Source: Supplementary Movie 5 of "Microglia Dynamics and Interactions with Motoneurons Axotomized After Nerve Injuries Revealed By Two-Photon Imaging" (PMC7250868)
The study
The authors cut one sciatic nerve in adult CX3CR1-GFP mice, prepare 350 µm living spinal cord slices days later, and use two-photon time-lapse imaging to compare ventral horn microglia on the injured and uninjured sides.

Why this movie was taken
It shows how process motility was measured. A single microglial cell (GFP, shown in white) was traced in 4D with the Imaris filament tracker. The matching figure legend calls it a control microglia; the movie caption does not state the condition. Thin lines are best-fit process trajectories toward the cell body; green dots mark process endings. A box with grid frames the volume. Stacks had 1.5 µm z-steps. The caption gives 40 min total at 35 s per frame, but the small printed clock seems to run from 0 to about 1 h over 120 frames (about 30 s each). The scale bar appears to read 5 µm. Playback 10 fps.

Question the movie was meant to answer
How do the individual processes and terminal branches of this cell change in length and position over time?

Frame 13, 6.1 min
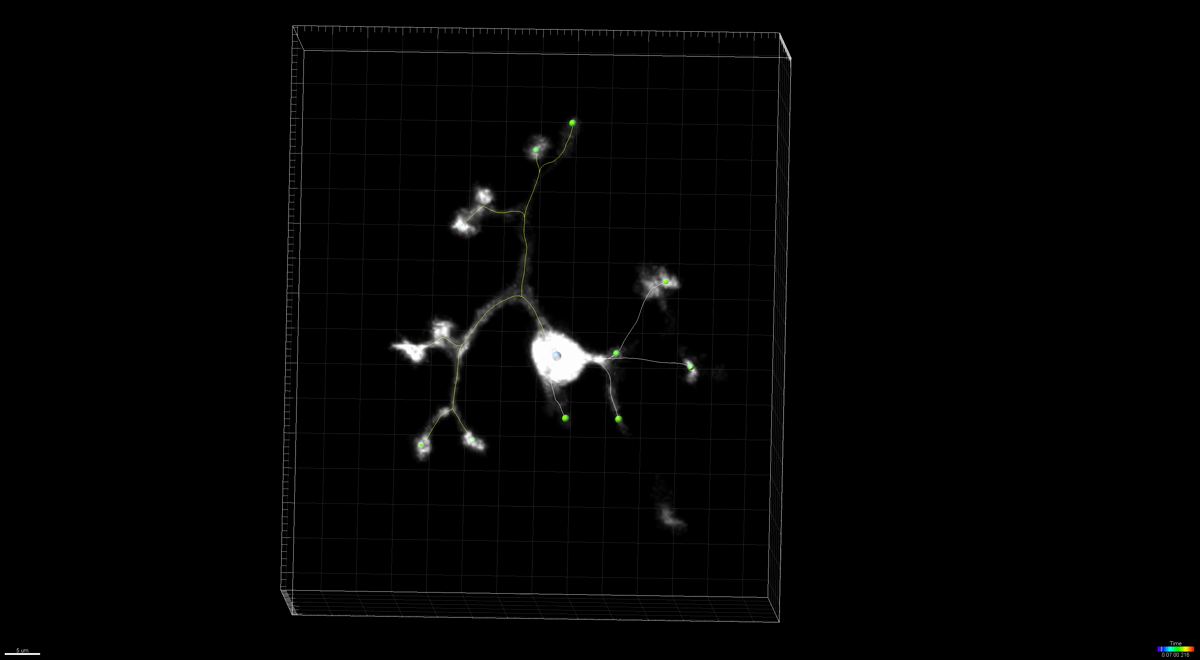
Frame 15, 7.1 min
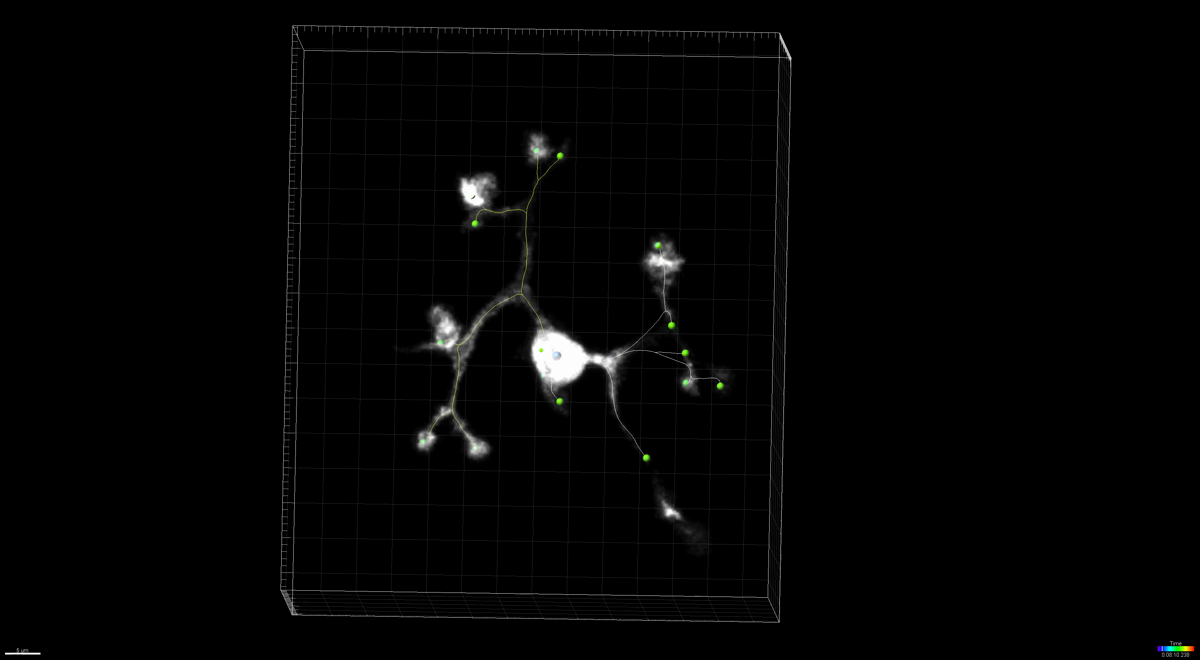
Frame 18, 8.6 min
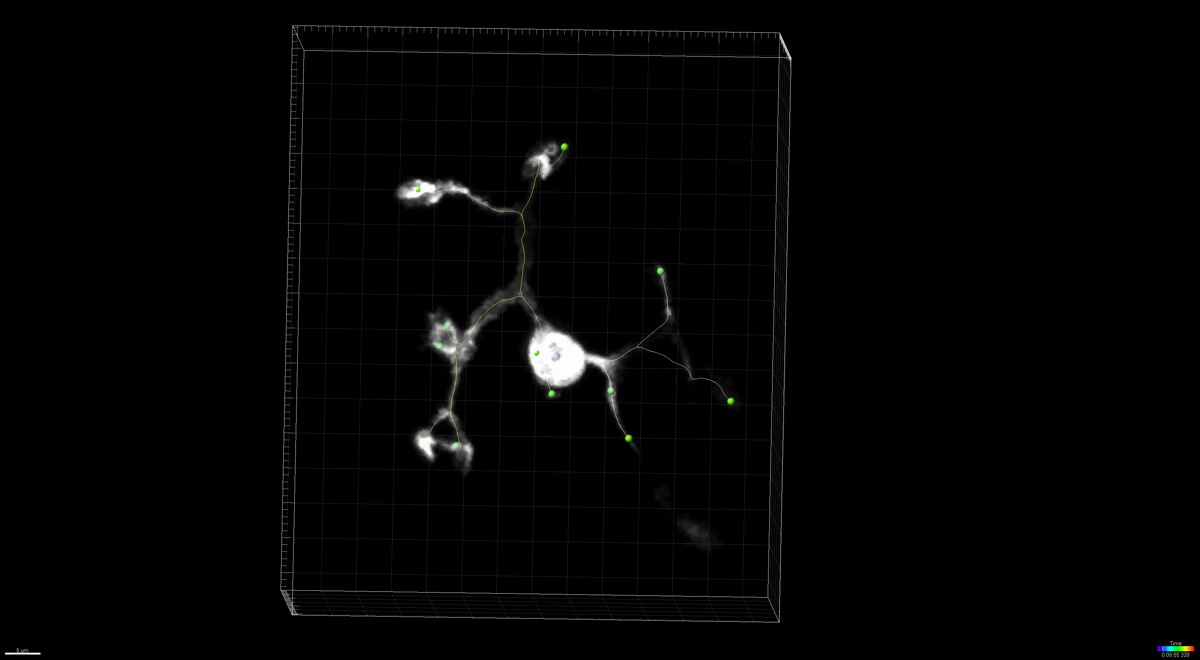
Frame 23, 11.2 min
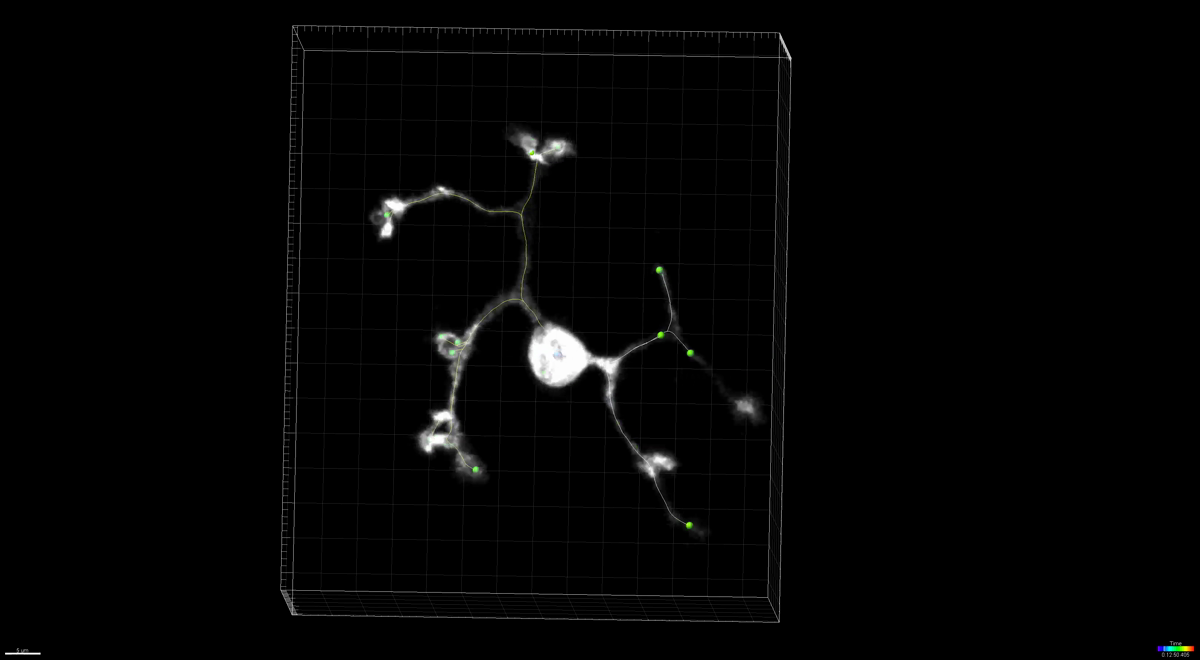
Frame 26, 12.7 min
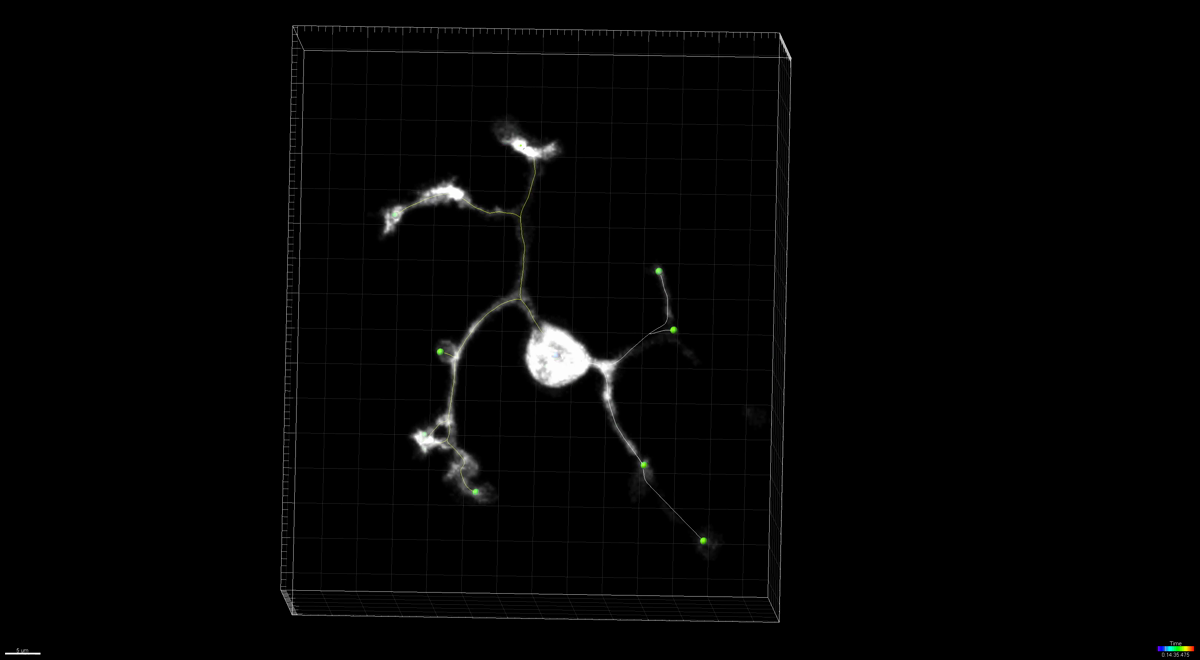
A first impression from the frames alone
A cup closes into a long-lived ring that stays put during process collapse and is then carried inward. Seen: a tip lobe opens into a cup (frames 13-15) and becomes a ring about 3 µm across by frame 18. The ring keeps its place while the tip beyond it grows and withdraws, is hidden briefly by bright cytoplasm (about frames 45-50), reappears within about 1-2 µm, then becomes the end of the shortening process and moves to the branch base. Established: microglia can engulf material at process tips in phagocytic cups and carry it inward. Inference: the sequence of cup, closed ring, fixed stage and inward transport fits tethering and uptake of an unlabelled object, in a cell listed as control. A looped lamella or fluid-filled vacuole could look the same.

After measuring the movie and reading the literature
Microglial cup becomes a ring that lingers
In one microglial cell, a side lobe folds into a small ring that stays near one spot for about 15 minutes while the process beyond it grows; after the process collapses, a ring at nearly the same place moves a short way toward the cell body, but whether it is the same ring, and whether it holds anything, is not shown.

This is one ring in one cell. Its closure, depth, contents and attachment cannot be tested in the movie, because no z-planes or second label are available.

Microglia, the resident phagocytes of the nervous system, fold their processes into cups that can close into vacuoles. Here a side twig becomes a C-shaped cup at frame 14 and an all-round ring by frames 16-18. The ring is real: the authors' two-photon panels in Fig 4d-e show it, mirror-flipped and unremarked.

Is it a shell or a loop? Two tips of the same cell enclose an open loop at frames 19-28. At matched size (2.5-2.8 µm) the loop's interior is 7-14% of its rim and the ring's is 37-53%. The rim has no gap in 11 of 15 frames measured between 17 and 34. This favours a shell early on. Against it, the ring shrinks to about 2 µm, where a toy torus with the widest blur gives 36-45% and no longer differs; gaps of 15-67 degrees appear in 8 of 8 frames measured from 36 to 44; and the lumen fills from frame 39. A cup that reopens or collapses is therefore possible.

The ring first drifts about 3 µm outward, then moves about 1 µm to frame 44, while the process beyond it grows and begins to withdraw. Frames 45-46 are saturated. Rings at 51-55 lie 1.0-1.4 µm from the old centre but are larger and sit in a bigger sac. One ring is somewhat likelier than two, no more. Between frames 58 and 61 the later ring moves 2.4 µm toward the branch base as the process end. It then becomes an irregular lattice that reaches the base; a ring arriving there was not seen.

My best explanation is a phagosome- or macropinosome-like vacuole parked where it formed. Uptake of an object, tethering and the means of transport are untested. An open or self-wrapping loop (EM precedent) and the unexplained club endings of slice microglia remain live rivals.

The source paper already reports control cups and inward phagosome travel, and zebrafish microglia do the same from branch tips. What is left is one unremarked long dwell, possibly followed by carriage with retraction. The whole sequence appears in 0 of 3 other movies; parts appear by eye in 3 of 3. Times carry about 15% uncertainty, since the clock and Fig 4 labels disagree. The deciding test is the original z-stack, then a membrane or fluid dye with a lysosome marker.

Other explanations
(1) Open loop, curled lamella or a process wrapping its own branch, probability 0.3. FOR: a true open loop forms in the same cell at frames 19-28; gaps at 36-44; microglial self-engulfment known by EM. AGAINST: size-matched lumen contrast.
(2) Club ending or fluid vacuole without an object, probability about 0.35, overlapping with the main explanation. FOR: authors describe dynamic club endings of unknown origin in slices; hollow clubs in Movie 2. AGAINST: begins as a cup on a side branch.
(3) Two rings, the first dissolving at about 39-46 and a second forming at 47-53, probability 0.4, compatible with the others. FOR: lumen filling, gaps, size jump from about 2.0-2.25 to 2.5-2.8 µm, saturation. AGAINST: centres only 1.0-1.4 µm apart; ring-like hole at 47-48.
(4) Overlay, drift or rendering artefact, under 0.03: the ring is in the two-photon panels of Fig 4d1, d2, e1; soma steady.

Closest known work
Nearest opened: PMC7250868, the source (cups, phagosomes, inward travel along a standing process; this ring drawn but unremarked). PMC9674339 (opened, passages): zebrafish microglia close cups at branch tips, about 40% abort, and carry phagosomes to the soma; labelled cargo, embryo. PMC5964317 (opened, passages): hippocampal slice-culture microglia engulf presynaptic material and move it toward the soma, and EM shows self-engulfment; smaller, labelled. PMC4553390 and PMC4881984: abstracts only. Left as new: one instance of a long dwell during growth of the distal process, possibly followed by carriage with the shortening process.

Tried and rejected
Unseeded fit locked onto the sac's lower lumen at 51-59 and lost the ring after 60. Seeded fits follow the eye, so they are not independent evidence of identity; frames 26, 43, 50, 57, 59 and 62 fit poorly. Ring fits in Movies 2 and 4 failed or were mostly misplaced. Drift and overlay artefact rejected. The earlier inward rate of 2.3-2.7 µm/min used poor fits at 59 and 62 and is withdrawn. The 2 µm toy torus overlaps the data and weakens the shell argument. Searches found no dwelling vacuole carried by retraction, but match titles and abstracts only.

